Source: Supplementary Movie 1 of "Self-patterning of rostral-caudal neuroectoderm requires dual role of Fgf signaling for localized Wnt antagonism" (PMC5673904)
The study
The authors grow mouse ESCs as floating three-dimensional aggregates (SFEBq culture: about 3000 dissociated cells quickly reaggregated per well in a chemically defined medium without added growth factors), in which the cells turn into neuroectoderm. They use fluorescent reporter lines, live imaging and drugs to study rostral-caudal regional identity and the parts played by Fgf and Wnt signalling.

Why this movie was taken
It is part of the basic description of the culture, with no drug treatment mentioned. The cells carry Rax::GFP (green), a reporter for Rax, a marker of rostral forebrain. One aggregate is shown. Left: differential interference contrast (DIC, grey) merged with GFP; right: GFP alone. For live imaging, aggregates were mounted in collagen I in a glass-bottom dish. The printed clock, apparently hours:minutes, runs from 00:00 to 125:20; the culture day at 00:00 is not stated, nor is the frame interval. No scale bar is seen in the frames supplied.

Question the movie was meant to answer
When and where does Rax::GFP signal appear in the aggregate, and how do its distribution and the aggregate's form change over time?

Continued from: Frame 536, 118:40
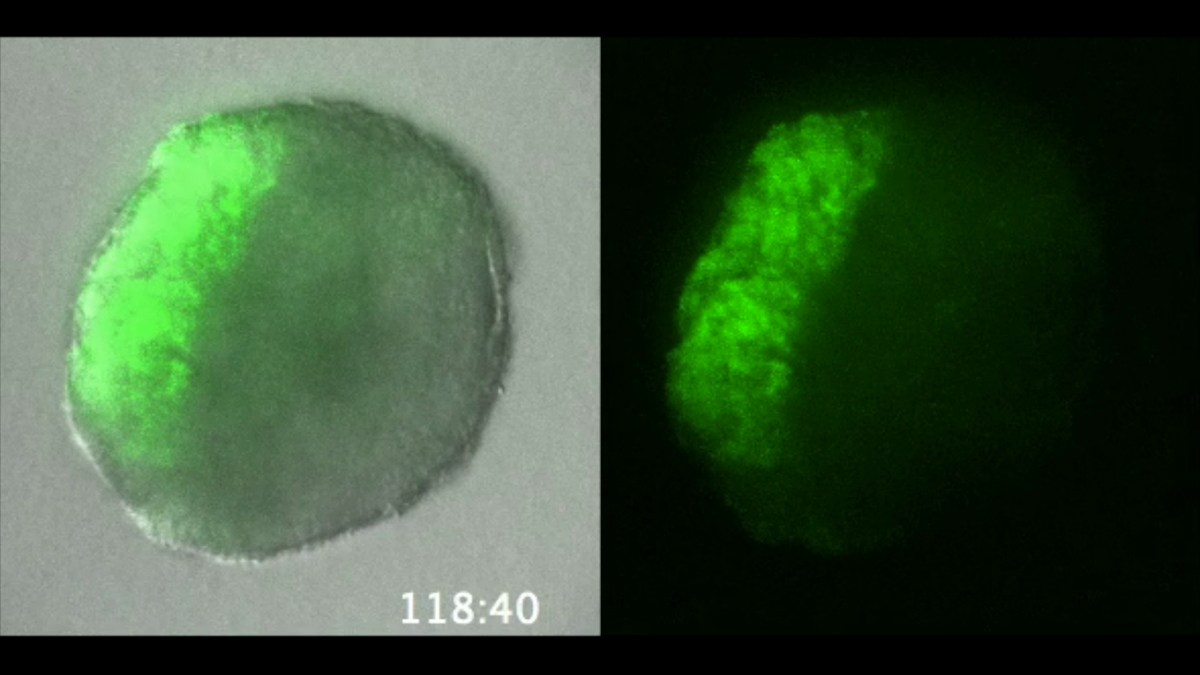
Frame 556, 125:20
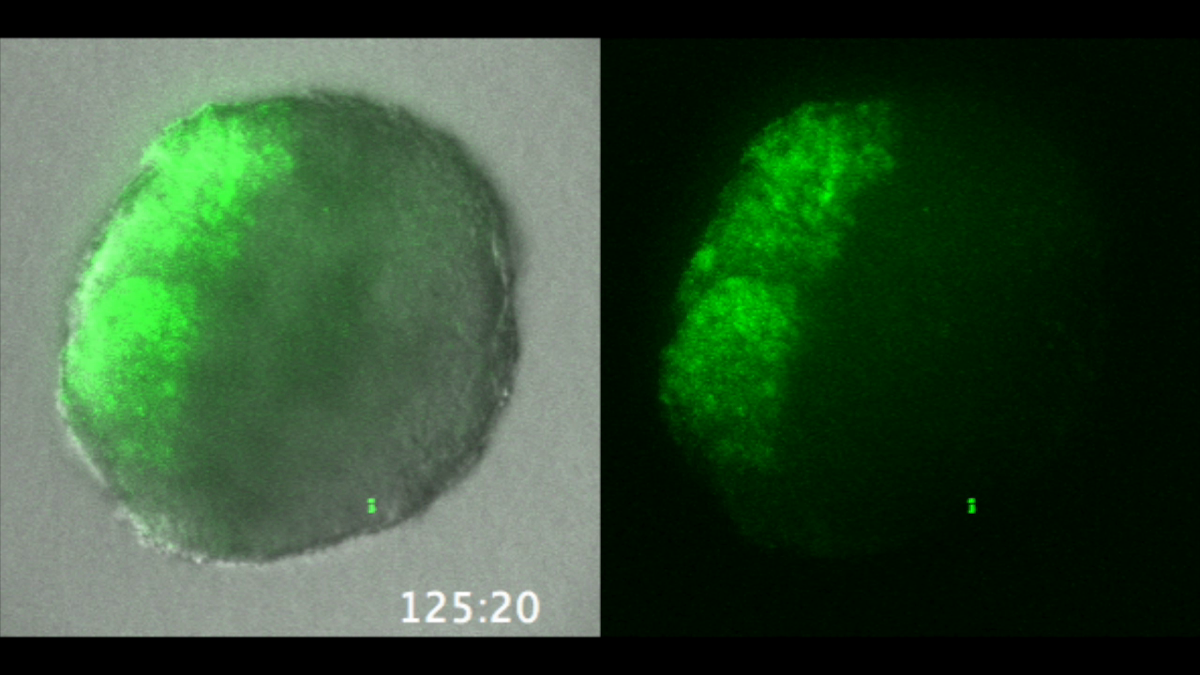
The aggregate ends with its Rax::GFP-positive tissue confined to one flank, crossed by a widening dim band. Diameter rises by about 2-3% and crescent length by 1-3% over 6 h 40 min, and the inner boundary holds, so the tissue still grows without the rostral-like state visibly spreading. The reporter has plateaued: flank signal is highest near 120:00 and only about 5% lower by 124:40, with small losses inside the domain and gains at its outer edge. The dimmer, grainier look at 125:20 appears abruptly, with a display change, so it is not evidence of Rax loss.

The seam widens into a dim band beside one lobe's sharp, rounded edge, while weaker Rax::GFP still joins the two lobes. Bending of the epithelium, with cells tilting out of focus, could produce this; so could fewer Rax-positive cells or weaker expression there. The outer contour stays almost smooth, without a deepening cleft, which weakens the folding reading: no evagination is shown.

The blocky spots far from the domain appear only at this last time point and are probably artefact, not newly Rax-positive cells. Overall, this movie shows patchy onset, consolidation, then maintenance of one asymmetric domain.

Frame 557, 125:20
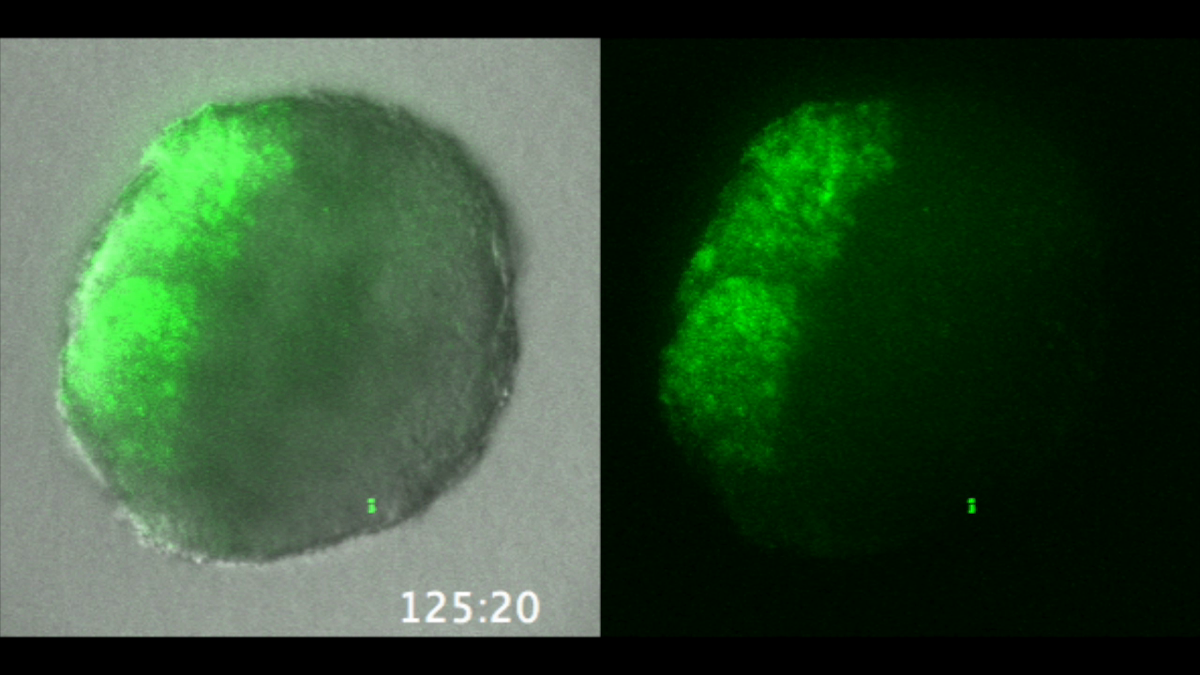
The aggregate has not changed: the clock still reads 125:20, and the outline, the Rax::GFP-positive flank and even the grain within it are the same, so this is the final moment held on screen. No biological time has passed, and the stillness is not evidence that growth or reporter expression has stopped.

The held view shows that the tissue linking the two lobes carries weaker Rax::GFP, especially near the outer surface. They are best read as one continuous domain with a dimmer band, where Rax-positive cells may be fewer, weaker or tilted out of focus.

The end state is therefore a single, unevenly bright rostral-like sector in an aggregate that is otherwise near background. The signal that placed it on this flank, and whether it would later evaginate, are not shown here. In a companion movie of the same study (Supplementary Movie 5), a Wnt reporter lights up across the aggregate from the Rax::GFP domain, so the dark tissue here may include a Wnt-active region that this line cannot reveal.

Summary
The aggregate's ESC-derived cells, given no added growth factors, probably form neuroectoderm and acquire regional identity from their own signals. In other systems, rostral forebrain forms where caudalising Wnt and Fgf activity stays low; neither was measured here. From 00:00 to about 56:00 the cells grow as a compact ball whose surface smooths, with no lasting Rax::GFP: only a faint tissue haze and one small patch that came and went between about 40:00 and 52:40. A paler outer zone suggests a peripheral epithelium, and on the reporter-poor flank DIC later shows a band with a clear inner boundary, sharpest around 92:00-102:40. Between 58:40 and 74:40, separate patches of cells in one half switch on the reporter. Signal there climbs steadily, and from about 83:20 to 92:00 it consolidates into a crescent on one flank while its inner margin fades. The crescent brightens through 102:40, fills in and lengthens by 118:40, then plateaus, keeping a sharp inner edge to 125:20. Diameter increases about 1.6-fold overall, probably through proliferation, without an evaginating vesicle. The movie thus shows patchy onset, consolidation and maintenance of one rostral-like domain.

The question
The movie answers it clearly for this aggregate in the imaged view, and partly in general. Rax::GFP is absent at 00:00 and not convincing at 37:20 or 56:00. It appears from about 58:40 and is unmistakable by 74:40, as patches in one half. By 92:00 it forms a flank crescent, which is denser and brighter at 118:40 and persists at 125:20 with a dimmer band across it. The aggregate enlarges, rounds early and becomes slightly oval again after about 80:00, but does not visibly bud. The title card gives days 1 to 7, so lasting signal starts at roughly day 3.5 to 4, close to the faint day-4 onset in a related culture [PMC4915947]; the exact starting hour is not given and GFP maturation delays the readout. A companion aggregate (Supplementary Movie 5) also forms a one-sided Rax::GFP domain, first clear near 70 h from day 1.25, so the asymmetry is not peculiar to this one. One view cannot establish the full three-dimensional pattern or cause.

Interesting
1. Scattered, broader onset becomes one narrower domain. Cells may sort together, or outlying cells may lose Rax. The change is clear; the mechanism is uncertain, and focus could contribute. In the companion aggregate a Wnt reporter rises across from the Rax domain only about half a day after Rax::GFP, so opposing Wnt may sharpen or maintain the boundary rather than start it, allowing for reporter delay. Track sparsely labelled nuclei in three dimensions alongside a destabilised Rax reporter and a Wnt reporter.

2. Net growth is slow and uneven. A 1.6-fold diameter increase implies only about 4-fold volume if depth scales, about two doublings in 125 h. Diameter grows fastest around onset (about 0.6% per hour from 63 to 79 h), slows to about 0.2% per hour while the crescent consolidates, then recovers to about 0.4%. Death, cell-cycle slowing, compaction or culture and imaging stress could explain this; the cause is unknown. Count nuclei and measure EdU and cleaved caspase-3 in imaged and unimaged aggregates.

3. A dim seam, from about 113:20, takes the place of an earlier gap and widens into a band across the domain. It could be bending tissue or a lasting weaker Rax subregion. The band is visible, but its meaning is a guess. Optically section cleared aggregates stained for Rax, laminin and apical aPKC, and follow them longer to see whether lobes evaginate separately.

